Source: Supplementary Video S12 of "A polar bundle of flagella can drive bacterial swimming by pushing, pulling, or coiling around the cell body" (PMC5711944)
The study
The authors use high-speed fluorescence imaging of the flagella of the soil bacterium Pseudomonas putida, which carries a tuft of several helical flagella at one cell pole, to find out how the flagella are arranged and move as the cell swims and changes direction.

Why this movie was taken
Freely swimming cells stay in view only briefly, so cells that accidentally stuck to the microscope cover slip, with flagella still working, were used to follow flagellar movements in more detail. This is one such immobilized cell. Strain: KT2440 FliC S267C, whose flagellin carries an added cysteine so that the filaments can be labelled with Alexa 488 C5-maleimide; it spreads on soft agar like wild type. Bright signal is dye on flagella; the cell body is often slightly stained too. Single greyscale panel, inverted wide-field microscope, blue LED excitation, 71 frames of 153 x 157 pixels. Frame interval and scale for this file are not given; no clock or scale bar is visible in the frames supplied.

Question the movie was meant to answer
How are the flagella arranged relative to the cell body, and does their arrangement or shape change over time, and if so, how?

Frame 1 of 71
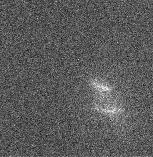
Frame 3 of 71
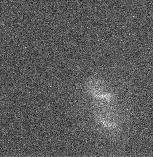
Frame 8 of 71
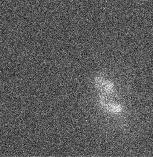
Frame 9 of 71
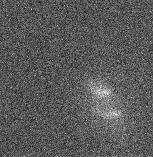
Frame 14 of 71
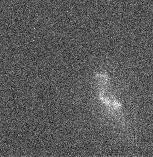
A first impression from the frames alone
A tuft probably wrapped around a stuck body becomes a tuft extended from the pole within one recording. Seen: a compact coil with two cross-bands (frames 1-22) lies over the region later occupied by the faint limb. From 45 a slender bundle folds out from one end of that limb, and by 69-71 bundle and limb form almost one line. The limb hardly moves while the bundle turns through a large angle. Inference: the flagella were wrapped around the body and came off while still attached at the pole. Because the body is held, swimming flow and body reorientation are not needed for this switch, so motor torque and filament mechanics may be enough. The body outline is never sharp, so a wrapped and a merely adjacent coil are not strictly separated.

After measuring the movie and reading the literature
Stuck bacterium unwraps its flagella from its body
In this movie one bacterium stuck to the glass uncoils its flagella from along its body and stretches them out from the same pole, which is exactly what the authors published the movie to show.

The first reader saw a compact coil give way to a long bundle on a cell that did not move. That is real, as one event in one cell. For the first 24 frames the flagella form a tight coil whose bright cross-bands travel away from one pole, repeating every 8 frames, then stand still for about four frames. A loop opens at the pole in frames 26-27 and a larger one grows in frames 42-46. The bundle then swings from about 50 to about 160 degrees from the faint limb by frames 69-71.

The faint limb behaves as a stuck body. From frame 46 its ridge stays within about 3 px while the bundle sweeps. During the coil phase light extends beyond the coil along the same line, 14.6-17.5 grey levels against 3-4 in a mirrored box. This is not clean: the box is nearer the coil than its mirror, and the early peak sits up to about 10 px from the late one. The body's early position is therefore supported, not measured. Nor can one focal plane show filament both over and under the body, and there is no body label or view of the motor.

Two of four other movies opened show unwrapping: S13 in a stuck cell and S11 in a free cell, where a loop opens before the body turns. S10 shows the reverse order, and S9 no unwrapping in the frames viewed. S10 and S13 match this limb at 0.96 and 0.95 at nearly the same pixels, so they are probably this cell: three unwrapping events, probably two cells.

The paper reports all this. S12 is captioned as a wrapped-to-pushing transition of an immobilized cell, and Fig. S3 prints six of its frames with a cartoon, times and rotation arrows. The labels imply 2.5 ms per frame, so eight frames equal 50 Hz, the stated wrapped-mode frequency. The authors attribute the switch to motor reversal.

The reader adds that swimming and body turning are not required. That follows for this one held cell, and is close to implicit in the authors' use of it. That torque and filament mechanics suffice is untested. A later model already makes torque and hook flexibility the controls, and body and flagella have since been labelled in two colours in agar. The short halt is a weak lead, and S13 seems to go against it. I score the finding low: true, and already published as the movie's own message.

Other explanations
1. Coil beside the body, not around it: about 4%. For: one focal plane, no sharp outline. Against: coil lies along the limb, bands repeat at the published wrapped-mode frequency, S10 and S11. No deciding test possible here.
2. Faint limb is out-of-focus flagella: about 3%. For: faint and rather long. Against: in this movie it keeps place, width and brightness while the bundle swings; in S10 and S13 a limb of matching shape sits at nearly the same pixels. Its brightness was not measured in those two.
3. Body tilt or drift made the change: about 1%. Against: ridge within about 3 px from frame 46, continuous intermediate loops. For: early position not cleanly measurable.
4. Spliced or repeated frames: below 1%.

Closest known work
Nearest: PMC5711944 (source, opened): same movie, same transition and same reading. Left as new: only the spelled-out remark that one held cell makes the switch without swimming.
PMC9374775 (opened): its correction, a scale bar in Fig. 2.
PMC9021275 (passages opened): free-swimmer model in which hook bending and motor torque set the modes; unwrapping to push fails if the pause is below 0.025 s. Same process, simulated, not a held cell.
PMC9765564 (passages opened): P. putida with flagella and body in two colours, in agar.
PMC12820085 (passages opened): wrapped and unwrapped states follow motor direction in confined Caballeronia; hook flexibility needed.
PMC6299084 (passages opened): Shewanella wrapping, torque-dependent model.
PMC6158295 (abstract only): extended-wrapped transitions in Helicobacter suis.

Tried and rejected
Counting S10, S12 and S13 as independent: rejected, S10 1-20 and S13 match this limb at r 0.96 and 0.95. The S10 20-32 match was worse (r 0.89, offset -12,-9), probably because the bundle overlaps the limb; this counts against the match but not enough to reject it. Minimum projection as body mask: biased by overlap. Second-moment axis: dominated by the bundle, mask breaks at frame 71. Single-wavelength phase: uneven steps and weak amplitude in several frames, so used only with the kymograph and lag correlation. Bundle angle before frame 44: not separable from the limb.

